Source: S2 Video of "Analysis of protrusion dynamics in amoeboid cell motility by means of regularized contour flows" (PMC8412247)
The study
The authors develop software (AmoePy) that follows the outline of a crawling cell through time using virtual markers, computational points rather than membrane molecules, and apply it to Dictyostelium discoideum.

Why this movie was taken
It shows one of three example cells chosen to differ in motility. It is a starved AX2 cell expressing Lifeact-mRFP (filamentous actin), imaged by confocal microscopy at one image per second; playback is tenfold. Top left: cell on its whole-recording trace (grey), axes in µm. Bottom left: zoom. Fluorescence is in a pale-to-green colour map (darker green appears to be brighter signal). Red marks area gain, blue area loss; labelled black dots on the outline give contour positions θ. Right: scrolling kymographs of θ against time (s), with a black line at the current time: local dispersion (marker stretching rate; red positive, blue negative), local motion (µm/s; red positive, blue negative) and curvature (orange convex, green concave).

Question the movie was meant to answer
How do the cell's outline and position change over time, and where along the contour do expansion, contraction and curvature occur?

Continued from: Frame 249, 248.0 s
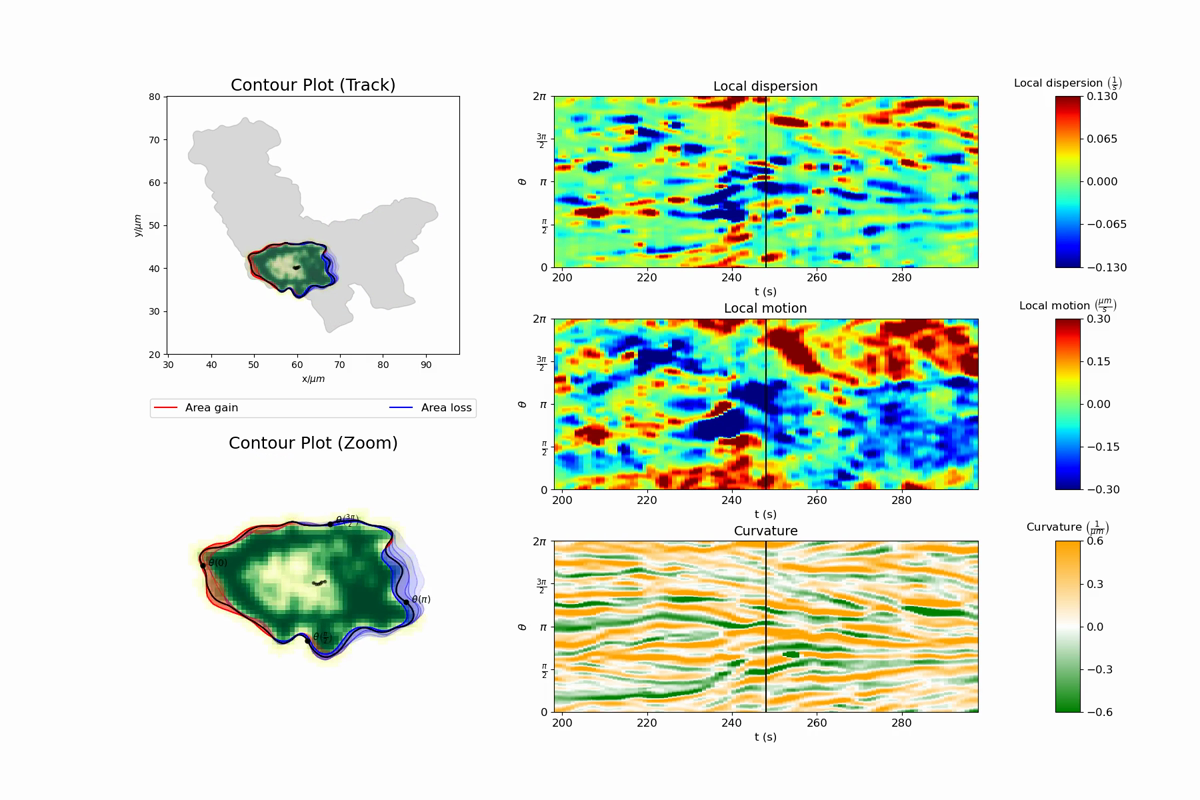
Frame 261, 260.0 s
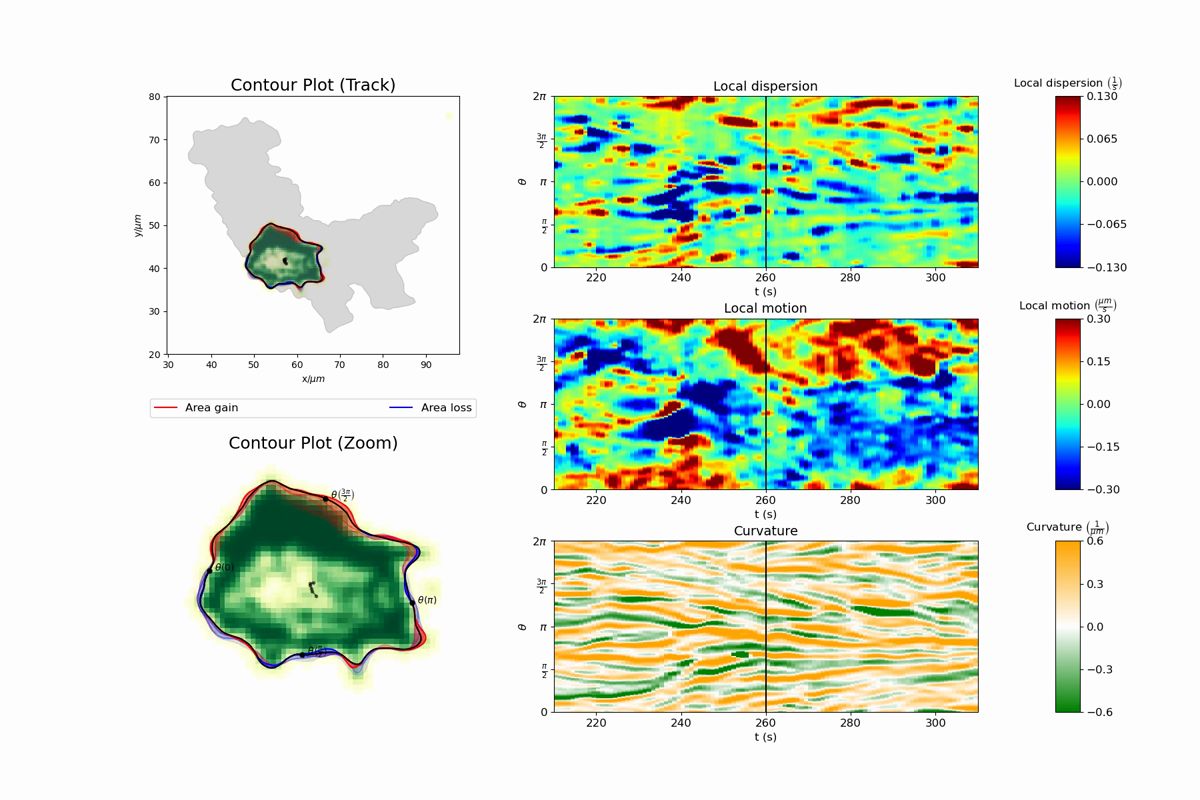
The cell swings its front away from θ = 0 and builds a new one between 3π/2 and 2π, as the kymographs suggested, so the θ = 0 front I described was short-lived. Advance at θ = 0 fades by about 254 s and gives way to slight retraction. The new lobe starts at about 250 s on the adjoining flank, exceeds 0.3 µm/s with markers stretching, and reaches about 4–5 µm beyond the old edge.

F-actin fills the lobe throughout while the pale interior stays behind, which favours local actin assembly over a bleb or returning cytoplasm. After 254 s the strongest gain travels along the edge toward 3π/2, perhaps as a spreading actin wave.

Rear retraction near θ = π weakens by about 256 s, and the thick F-actin zone there thins, so the cell becomes broader and rounder. Its centroid moves about 3 µm, turning toward the lobe. The kymographs show renewed gain there from about 270 s, opposite broad retraction, suggesting more persistent polarity.

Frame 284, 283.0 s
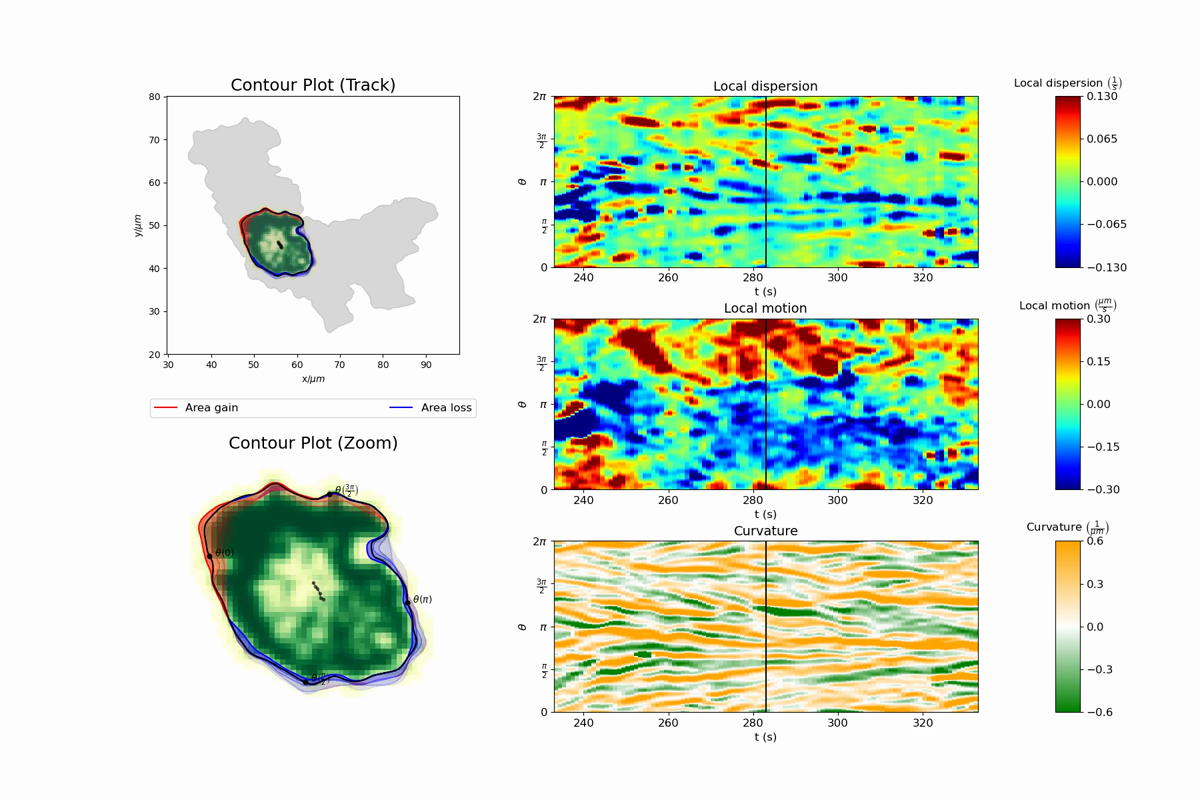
The cell now holds one axis, pushing between 3π/2 and 2π and pulling in the opposite side, which supports the more persistent polarity expected earlier. It first hesitates: at about 262-270 s the earlier burst dwindles, leaving small gains that travel toward π while θ = 0 slips back. From about 272 s, broad gain returns and often exceeds 0.3 µm/s, reaching θ = 0 by 279-283 s with markers stretching there. F-actin remains thick along this front, consistent with renewed assembly at a site that was already active.

Retraction spreads from π/2 past π as one broad, moderate zone, unlike the localised arm collapses, probably through myosin II along the whole rear cortex. The rear corners smooth out, and front and rear each move about 3-4 µm, carrying the centroid a similar distance.

By 283 s the edge between π and 3π/2 folds into a sharp notch, where advancing front meets retracting flank; local contraction probably deepens it. Pale spots toward the rear may be vacuoles.

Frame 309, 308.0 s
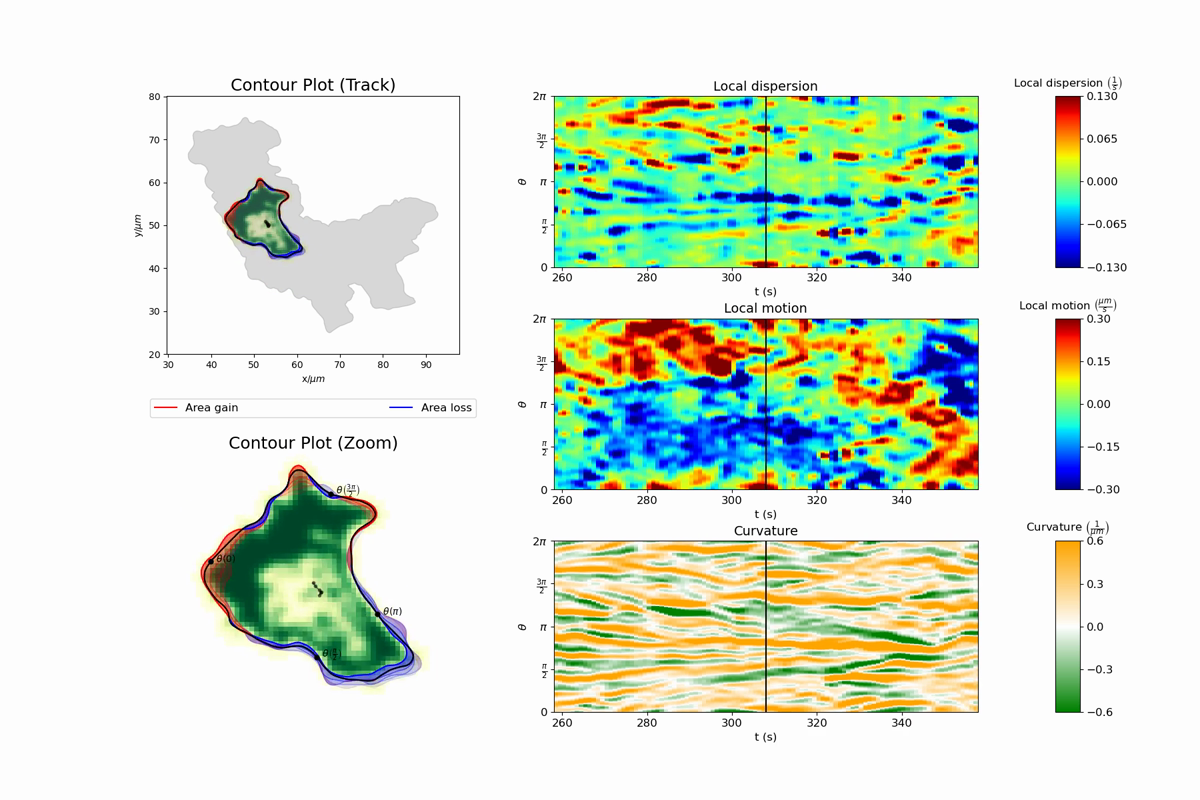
The cell keeps its axis and becomes a tapered, tailed crawler, with its centroid advancing about 6 µm. Until about 291 s the front pushes between 3π/2 and 2π; the gain then shifts to 3π/2, often above 0.3 µm/s, and an F-actin-rich cap builds there by 300 s. This again fits assembly spreading along an already active edge.

The notch between π and 3π/2 opens from about 291 s as its overhanging front corner withdraws, and the whole flank then draws in, leaving a smooth concave side. The rear narrows into an F-actin-rich tail between π/2 and π, where steady retraction and persistent marker compression fit sustained contraction, probably by myosin II.

Around 304 s the front falters and its shoulder toward θ = 0 pulls back. By 308 s gain is split among a pointed tip, a corner on the other side of 3π/2 and θ = 0, suggesting competing assembly sites. The kymographs on screen already show front and rear largely exchanging signs from about 345 s, so the axis may reverse.

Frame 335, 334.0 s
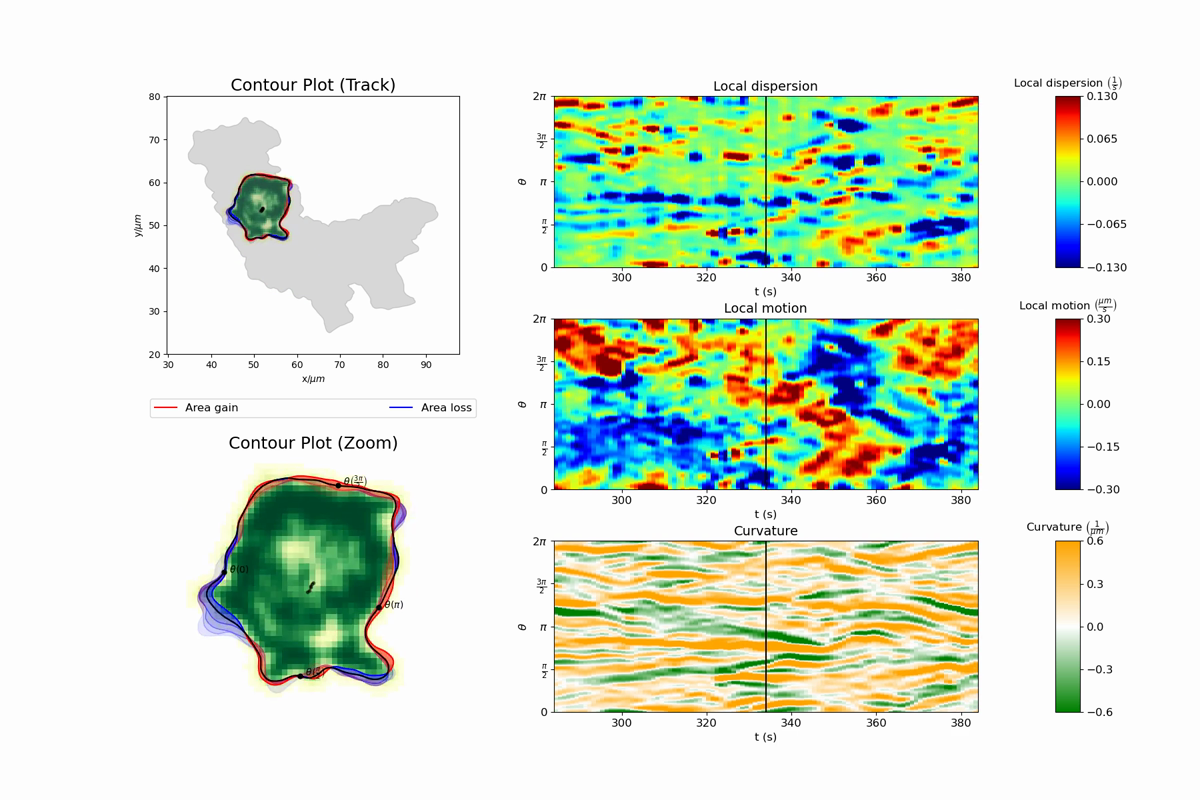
The cell starts to lose its front-rear axis as advance migrates around the cortex. Advance between 3π/2 and θ = 0 merges the pointed tip and shoulders into a smooth edge by about 317 s. The θ = 0 shoulder then pulls back from about 321 s, strongly by 330-334 s, while gain passes 3π/2 and spreads toward π, filling the concave flank. F-actin stays thick along this edge, consistent with assembly spreading laterally, perhaps as a wave.

The tail shortens to an F-actin-rich stub as markers compress, and the cell becomes a compact block whose centroid has advanced about 3-4 µm. The pale interior breaks into patches, perhaps from cytoplasmic rearrangement or a change in the confocal plane. A small spike appears abruptly near π/2 at 321-325 s; its later F-actin-rich corner suggests a real protrusion, though an outline jump may have exaggerated its onset.

The kymographs show the gain continuing toward π/2 by about 350 s, so the predicted reversal looks more like a rotation, and the old front regains activity from about 365 s.

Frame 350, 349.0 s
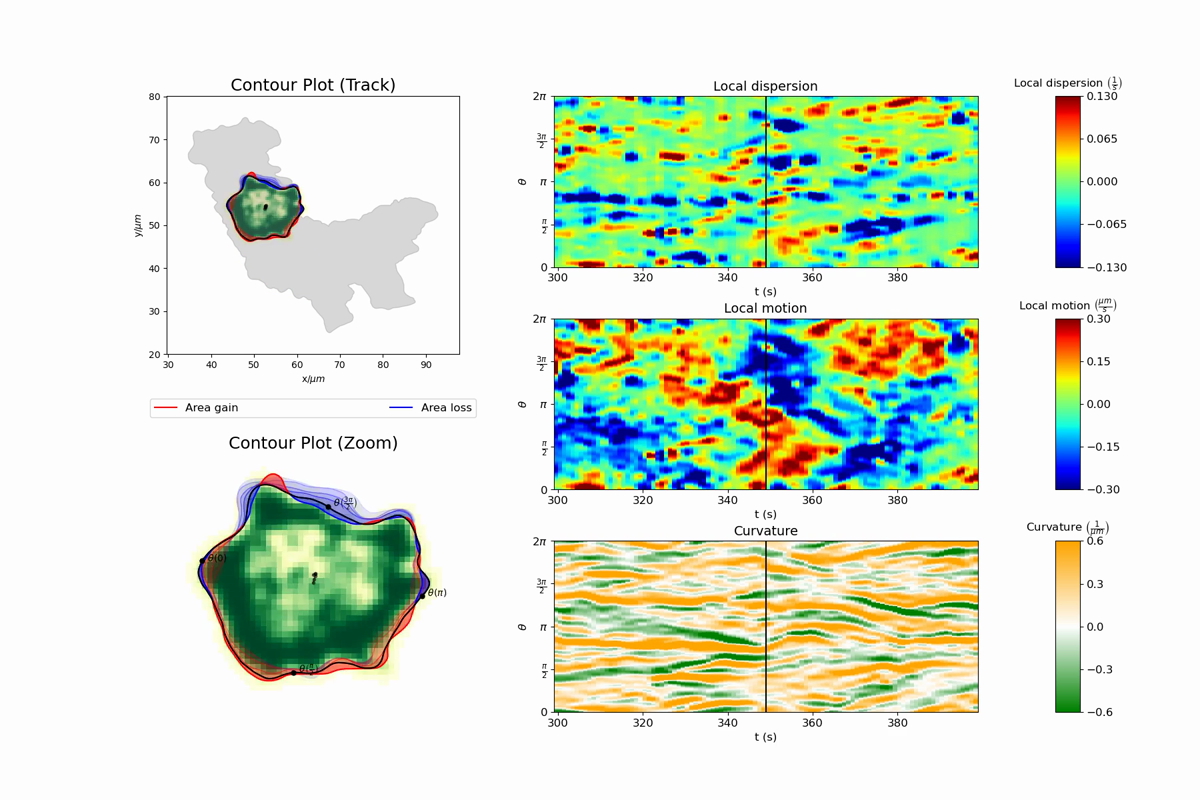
The cell reverses its polarity: the old front near 3π/2 now retracts while the former rear, from θ = 0 through π/2 toward π, advances. The switch begins sideways. Gain moves along the flank between 3π/2 and π until about 342 s, then fills the concave edge beside the old tail, whose stub is absorbed by about 346 s. Retraction follows behind it, spreading across the 3π/2 edge and exceeding 0.3 µm/s by 346-349 s. Gain also appears separately between θ = 0 and π/2 from about 346 s, so lateral rotation alone does not explain the reversal.

F-actin thickens along the new advancing side, while the pale interior expands toward the retracting edge, consistent with actin assembly relocating as the old front loses support. A small protrusion survives between 3π/2 and 2π, perhaps a remnant of front activity. The centroid shifts only about 1 µm. The kymographs show the old front advancing again from about 365 s, so this reversal will probably be brief.

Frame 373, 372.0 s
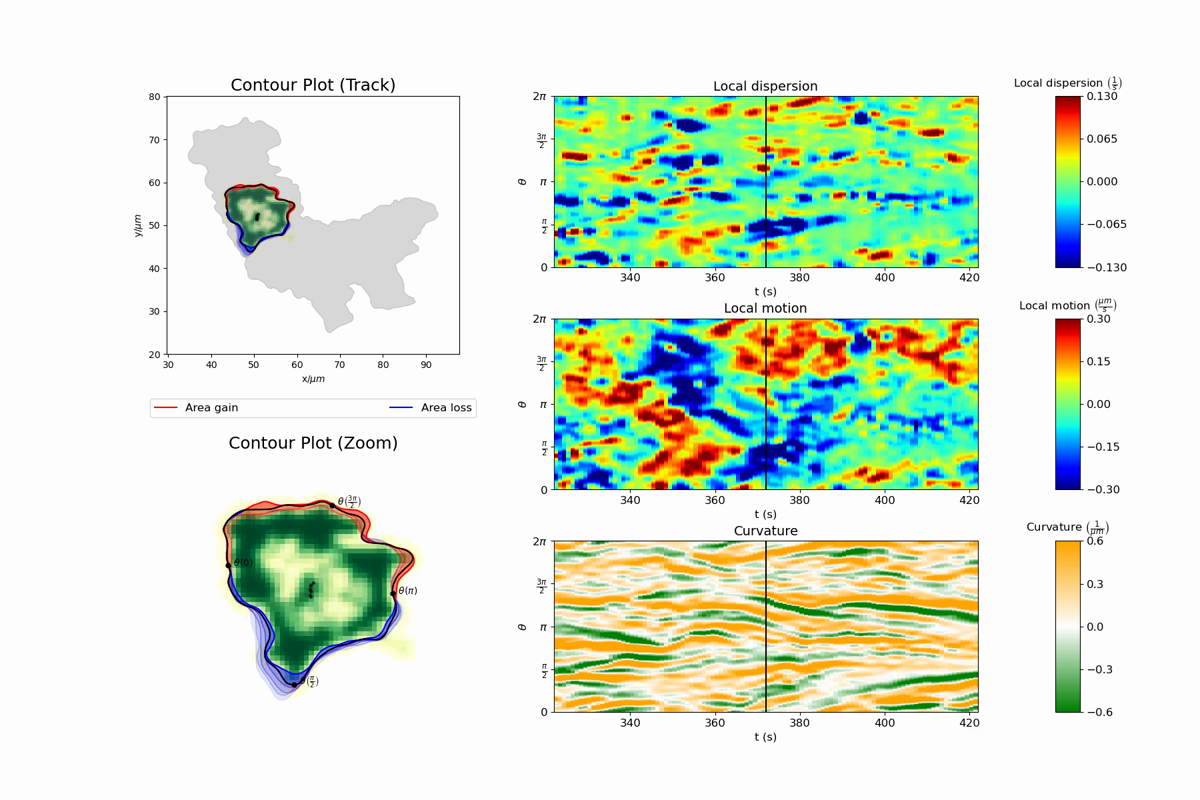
The cell ends its brief reversal and restores its former axis, as the kymographs suggested, with the 3π/2 side leading and π/2 becoming the tail again. Until about 357 s the old front keeps retracting, its leftover spike is absorbed, and gain between θ = 0 and π/2 shifts the centroid about 2-3 µm that way.

Retraction then travels around the flank through π, reaching π/2 by about 366 s. As it arrives, the π/2 side, still extending at 364 s, narrows into an F-actin-packed tail and pulls back with strong marker compression. This resembles the earlier arm collapses and probably reflects myosin II contraction moving along the cortex, though passive release of the edge is possible.

Meanwhile gain restarts at the corner between 3π/2 and 2π at about 360 s and spreads across 3π/2 by 368 s; a separate small protrusion appears near π by 372 s. The front thus recovers before the opposite side collapses, suggesting renewed competition rather than a simple response to tail contraction.

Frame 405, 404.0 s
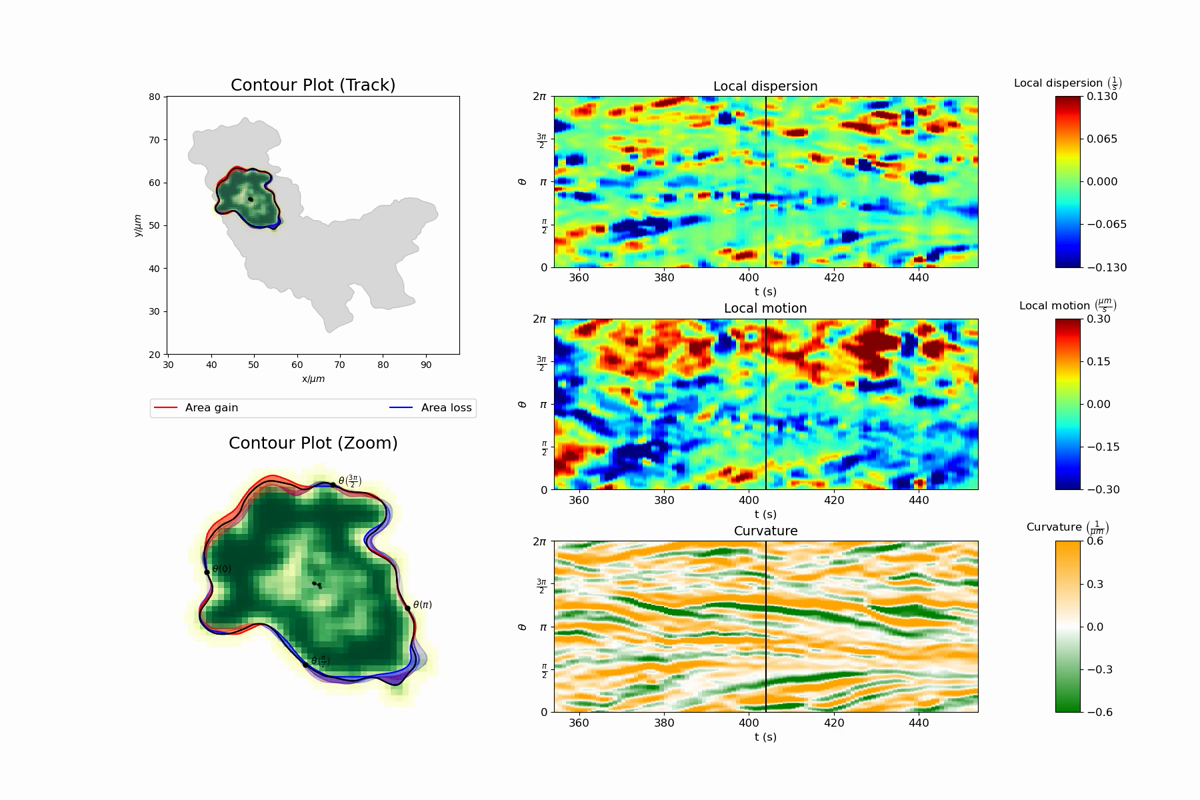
The cell consolidates its restored axis, with a broad front between 3π/2 and 2π and a blunt rear between π/2 and π, and its centroid advances about 4-5 µm. The competition I suspected near π was short-lived: the small protrusion there is withdrawn by about 383 s. The π/2 tail is absorbed over the same period as markers compress, after which the rear retracts more slowly and patchily, shedding only a small spike around 399 s.

The front still works in bursts. It pulls θ = 0 into a point by 383-388 s, retracts briefly beside it around 393-396 s with markers compressing, then widens that lobe by 399 s and resumes gain between 3π/2 and θ = 0. F-actin remains thick there throughout, so the site probably stays primed for assembly despite the pause.

The pale interior extends rearward after the tail collapses, then shrinks and becomes patchy, perhaps partly through a focal change. The kymographs show stronger frontal gain at about 425-435 s, suggesting this axis will last.

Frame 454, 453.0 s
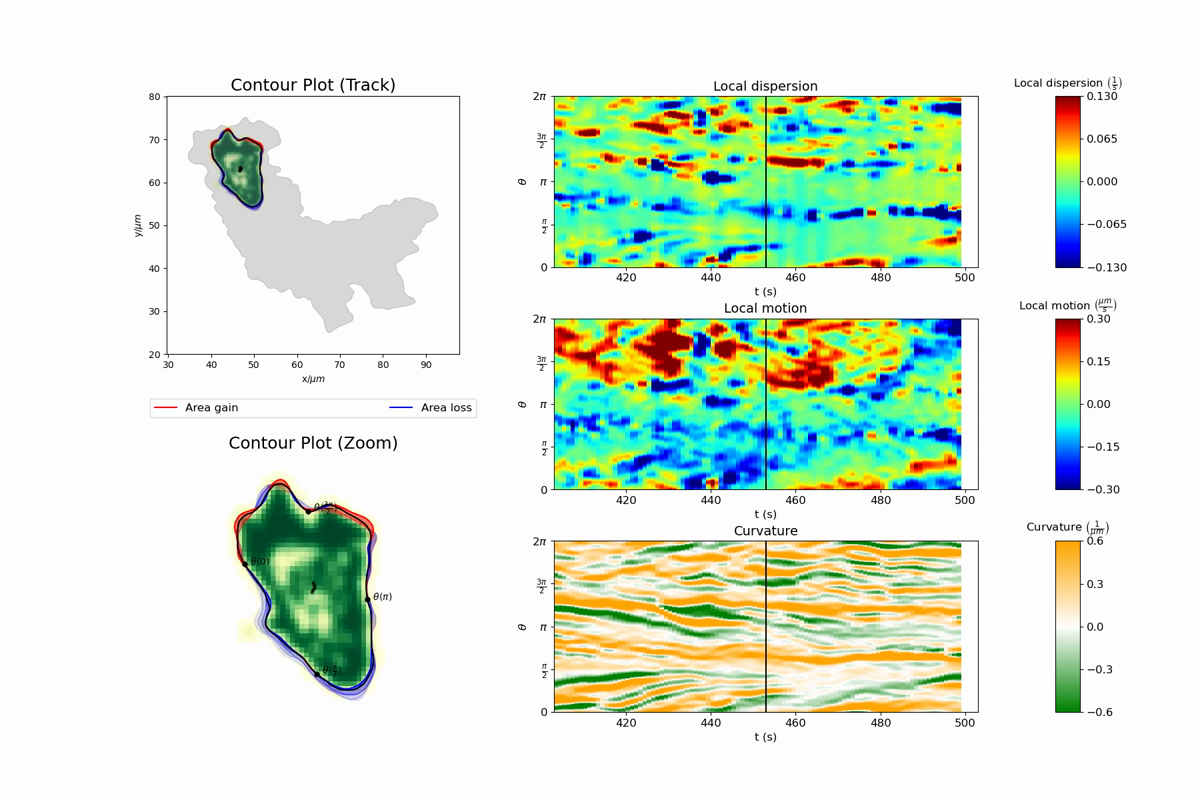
The cell keeps its axis, as expected, and becomes more streamlined, its centroid advancing about 7 µm. The front still works in bursts: it pushes to a peak near 3π/2 at 412 s, then advances above 0.3 µm/s between 3π/2 and 2π at about 425–435 s, with markers stretching. It pulls back briefly around 437 s and surges again by 445 s. F-actin stays along this edge through the pause, again suggesting a site that remains ready for assembly.

The bursts first enlarge the cell: its outline area rises by more than a quarter to about 433 s, then falls by about a quarter over the next 20 s as the sides lose their competing protrusions. The θ = 0 lobe, still extending at 428 s, withdraws by 445 s, while a spike near π at 437 s is just as short-lived. With steady rear retraction, this leaves a tapered cell about 18 µm long, consistent with contraction along the flanks and rear, probably by myosin II.

By 453 s the front has split around 3π/2 into a pointed tip and a shoulder, so two parts of the front may be starting to compete.

